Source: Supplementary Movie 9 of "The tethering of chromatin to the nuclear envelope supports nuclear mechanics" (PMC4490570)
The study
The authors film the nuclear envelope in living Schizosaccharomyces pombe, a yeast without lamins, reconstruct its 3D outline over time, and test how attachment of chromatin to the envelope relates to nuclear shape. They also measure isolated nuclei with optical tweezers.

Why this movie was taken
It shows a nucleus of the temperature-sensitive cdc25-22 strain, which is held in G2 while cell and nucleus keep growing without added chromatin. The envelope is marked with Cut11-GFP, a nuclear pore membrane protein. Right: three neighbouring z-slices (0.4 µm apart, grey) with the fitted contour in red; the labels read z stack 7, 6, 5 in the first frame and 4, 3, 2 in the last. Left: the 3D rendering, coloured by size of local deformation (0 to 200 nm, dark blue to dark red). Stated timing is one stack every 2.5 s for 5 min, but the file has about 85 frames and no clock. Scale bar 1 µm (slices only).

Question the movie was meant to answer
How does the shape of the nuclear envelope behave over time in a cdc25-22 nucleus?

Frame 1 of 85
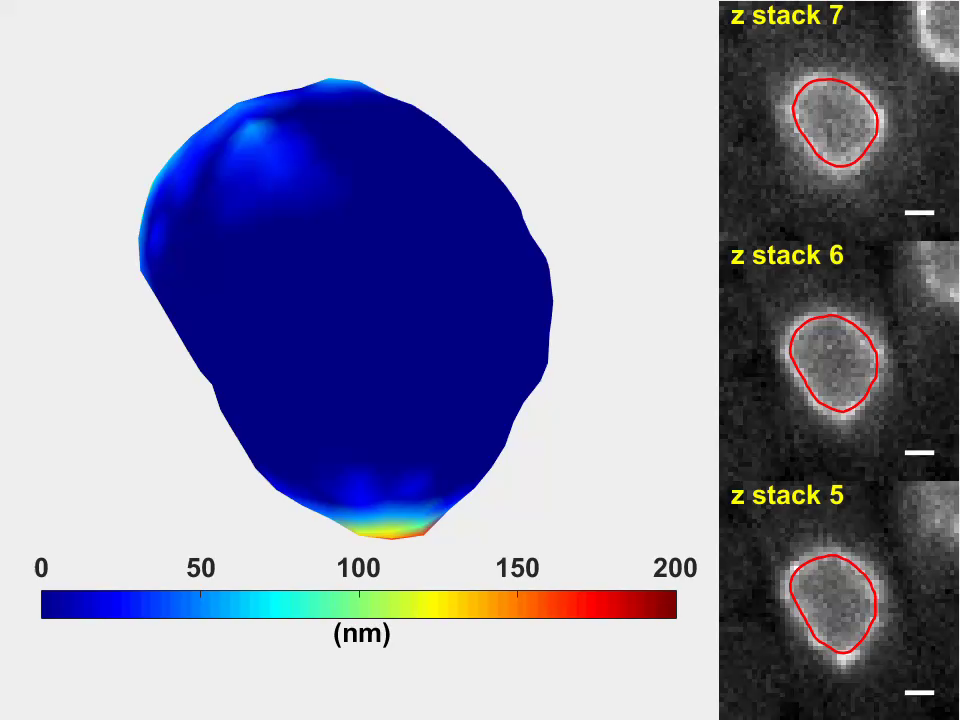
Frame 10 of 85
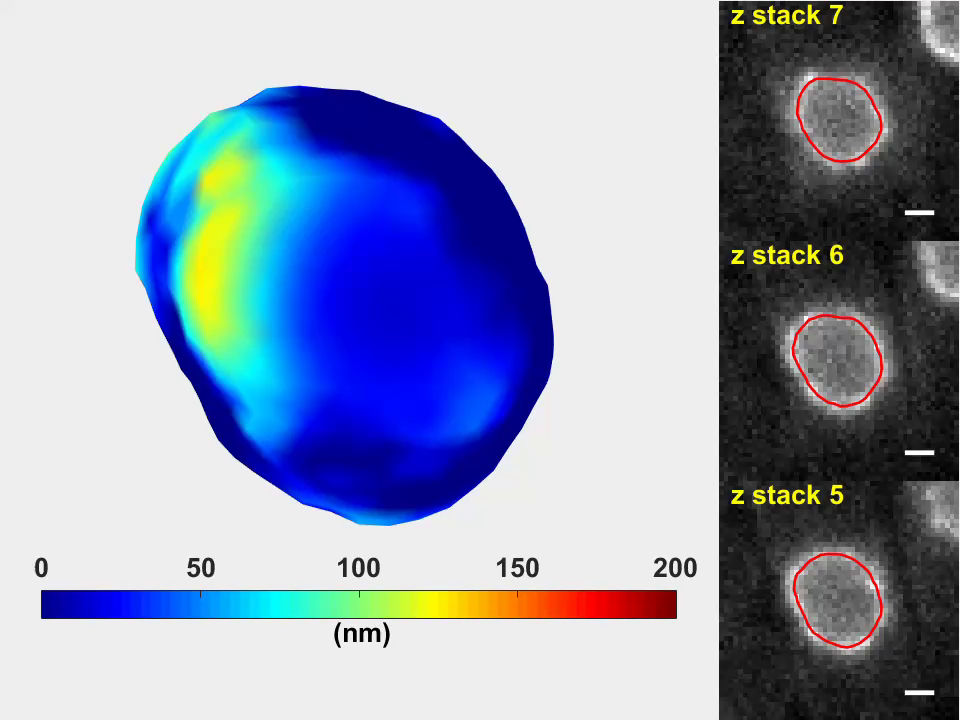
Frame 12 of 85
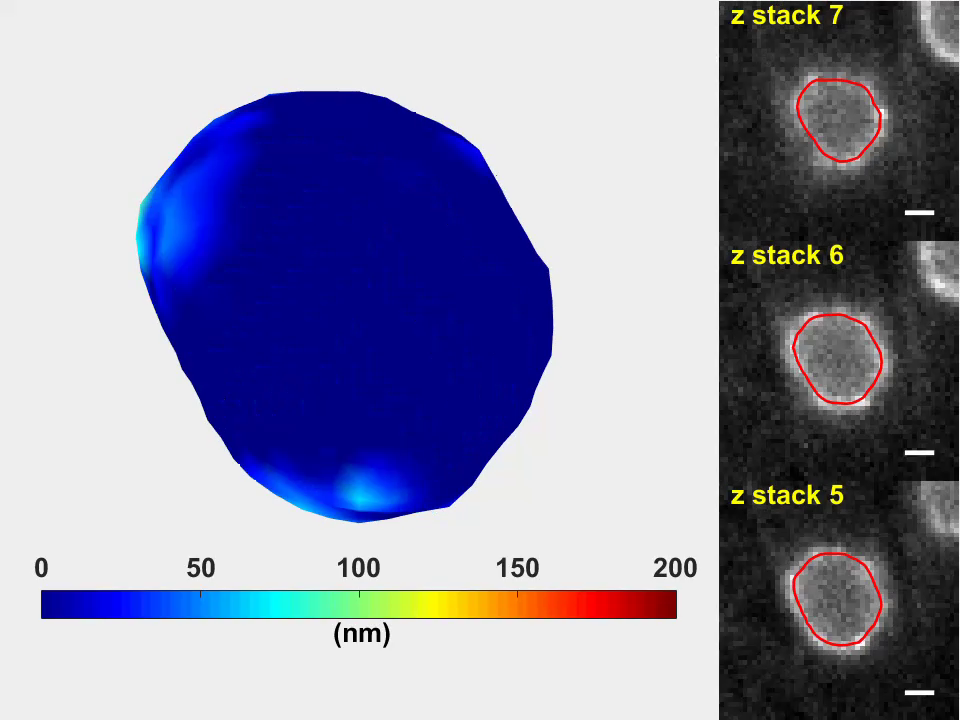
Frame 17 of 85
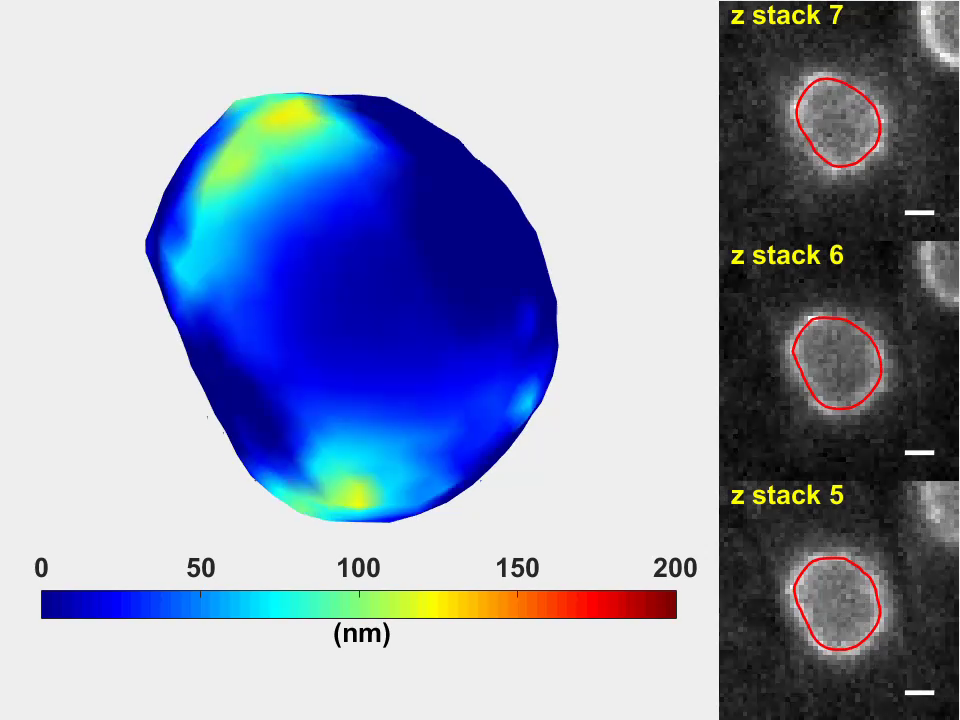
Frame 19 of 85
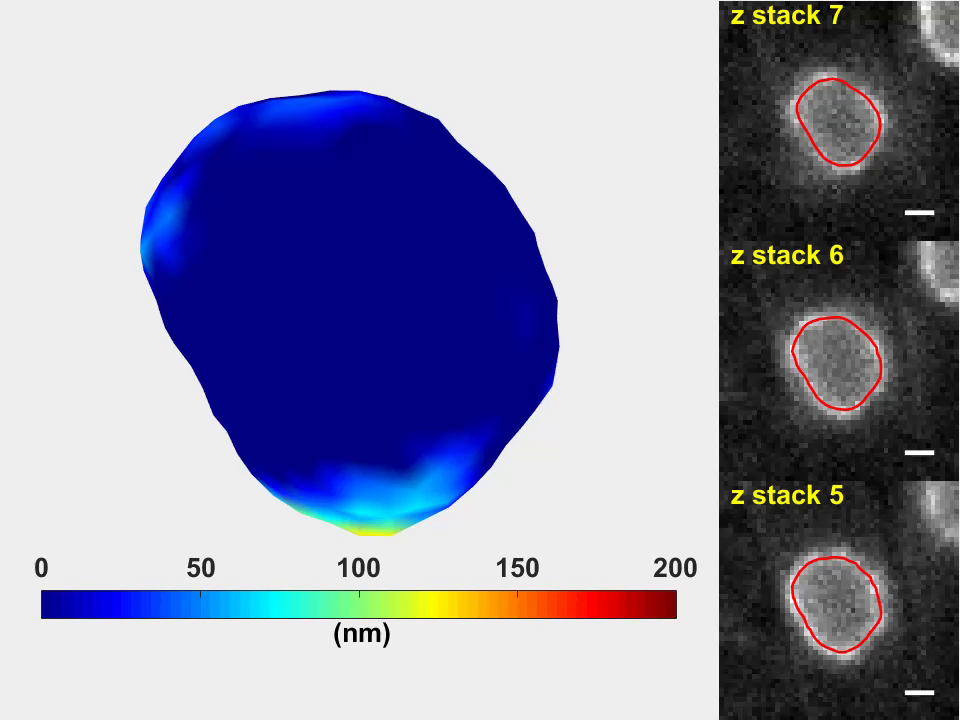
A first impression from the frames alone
The main axis of deformation turns by roughly a right angle as the nucleus slowly rounds up. Seen: in frames 1 to 39 the nucleus is egg-shaped and the strongest bulges lie mostly at the two ends of its long axis. From about frame 44 they lie mostly on two facing flanks, and frame 85 ends with a facing pair roughly across the original axis. The notes measured the rendered long axis about 8% shorter and the short axis about 9% longer at similar projected area. Inference: one slow, whole-nucleus change (elongated to round) runs over minutes beneath the bulges that last seconds. It resembles release of a sustained stretch or squeeze rather than many independent local pushes. Possible causes are loss of a microtubule contact, a change in an organelle pressing on the nucleus, or slow tumbling of an unequal-axis nucleus. The background offers no explanation for such a slow mode.

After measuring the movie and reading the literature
Nucleus rounds up; bulge axis only seems to turn
One egg-shaped yeast nucleus becomes rounder at nearly unchanged size, and because the colours show change from each point's own time average, this alone can make the coloured bulges seem to swing to the sides although the nucleus's long axis hardly turns.

What cannot be tested comes first: nothing here labels microtubules, the spindle pole body or the nucleolus, and only three slices are shown. The cause of the shape change is inference.

What is seen, in one cdc25-22 nucleus, is rounding. Aspect ratio falls from 1.22 to 1.09 in the rendering and in all three contoured slices, and in the grey Cut11-GFP images with the red line masked. Poles draw in by about 30-40 nm, flanks move out by about 70-150 nm, while area and a rough fitted volume change by a few per cent. The main fall happens inside one block of slice labels, in every slice. The same size of rounding occurs in 1 of 5 other movies, a heh1 deletion nucleus with no relabelling; wild type, heh2 deletion and triple deletion show none.

The headline turn needs correcting. The colours do move by about 75 degrees, but the shape axis moves by ten. The paper defines deformation as radius minus that angle's own time average. A nucleus that rounds must then look bulged at its ends early and its flanks late. That definition fits the rim colours better than distance from a circle in 6 of 6 movies, though only moderately (0.45-0.65). Removing a fixed-axis trend removes the flip in both strongly rounding nuclei, and a simulated rounding with no turn flips likewise. Measured against a circle at each moment, the bulges never leave the original axis.

Three results count against a tidy story. A conservative trend test gives only p=0.046, so one slow excursion, or early strong pushes, could suffice. The grey images show a small change in slice tilt, a third of what a rigid roll predicts, while the contours show none; some rotation may contribute. And isolated cdc25-22 nuclei relax faster than wild type, not slower.

The leading account is release of a microtubule push near the cell axis and ordinary recovery: the paper shows that large deformations need microtubules, lie near the cell axis, and decay more slowly in living cdc25-22 cells. Its MBC plots that I saw do not include cdc25-22. A lost squeeze from another structure remains open.

The paper shows this nucleus once, elongated, and no trace of its rounding in the parts examined. What remains new is modest: a slow trend can colour a time-mean deformation map as if its axis turned, and carries 28% of mid-nucleus variance here and 33% in heh1 deletion. Single nuclei cannot show whether this affects strain comparisons.

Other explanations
Tumbling of a rigid unequal-axis nucleus (about 12%, raised). A roll of about 35 deg about the long axis could widen the short axis, but predicts z half-height 1.61 um (measured 1.74) and a slice-centre shift of 0.118 um; measured change is 0.004 +/- 0.007 um in the contours. AGAINST my reading, the grey images give -0.038 +/- 0.009 um along the short axis, about a third of the prediction, so some rotation is possible. Such a roll would not shorten the long axis either. In-plane rotation is only about 10 deg.
Changing optical section (about 5%): labels change at frames 22, 55, 73, yet aspect falls within one label block in all slices (1.23 to 1.12, 1.23 to 1.12, 1.26 to 1.12), and heh1 deletion rounds without relabelling. Within that block slice areas do shift (top 6481 to 5963, bottom 6266 to 6758 px), so sub-slice drift exists.
Contour-fit artefact (about 3%): masked grey images agree.
Slow random excursion, or pushes that happened to be stronger early, with no separate slow mode (about 40%, overlaps the microtubule account): conservative p=0.046 and rebounds. The 0.70 correlation of opposite poles is inflated by recentring and cannot decide.
Lost squeeze from wall, vacuole or pad settling (about 25% as the cause): untestable here.
Swelling (about 3%): area and fitted volume change 2-4%.

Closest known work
Nearest: PMC4490570 (opened), the source. Same: this nucleus, microtubule-driven deformations that recover, more slowly in living cdc25-22 cells. Left as new: this nucleus's whole-body rounding, and that such a trend enters the time-mean deformation map as an apparent axis turn. PMC6829894 (opened passages): review; microtubules deform the envelope and recovery is slower without tethers; no two-fold trend. PMC8015250 (opened passages): cites Tran et al. 2001 for microtubule-dependent SPB oscillation and envelope deformation; itself about nuclear position. PMC1993828 (opened passages): model with a spherical resting shape for the interphase nucleus, so rounding is expected when force is removed. PMC9410708 (opened passages): near-zero nuclear membrane tension, osmotic size; not shape recovery. PMC10338514 (search listing only): shape fluctuations in G2 and early prophase, inward instabilities.

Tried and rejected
A check's contour decomposition used the wrong phase sign, so its detrended values, variance fractions and projections are void; redone in a check (its amplitudes and z fits do not depend on it). The first surrogate test was lenient and is superseded by a check. Focus drift, fit artefact, repeated frames and swelling do not explain the rounding. The image-based radius agrees poorly with the contour in low-amplitude nuclei (triple deletion r=0.18, wild type 0.65), so it is trusted only for large trends; heh1 deletion tilt from contours and grey images disagrees in part, so the tilt test is of limited precision. No seconds are measured: 85 frames at 2.5 s is 212 s, not 300 s.

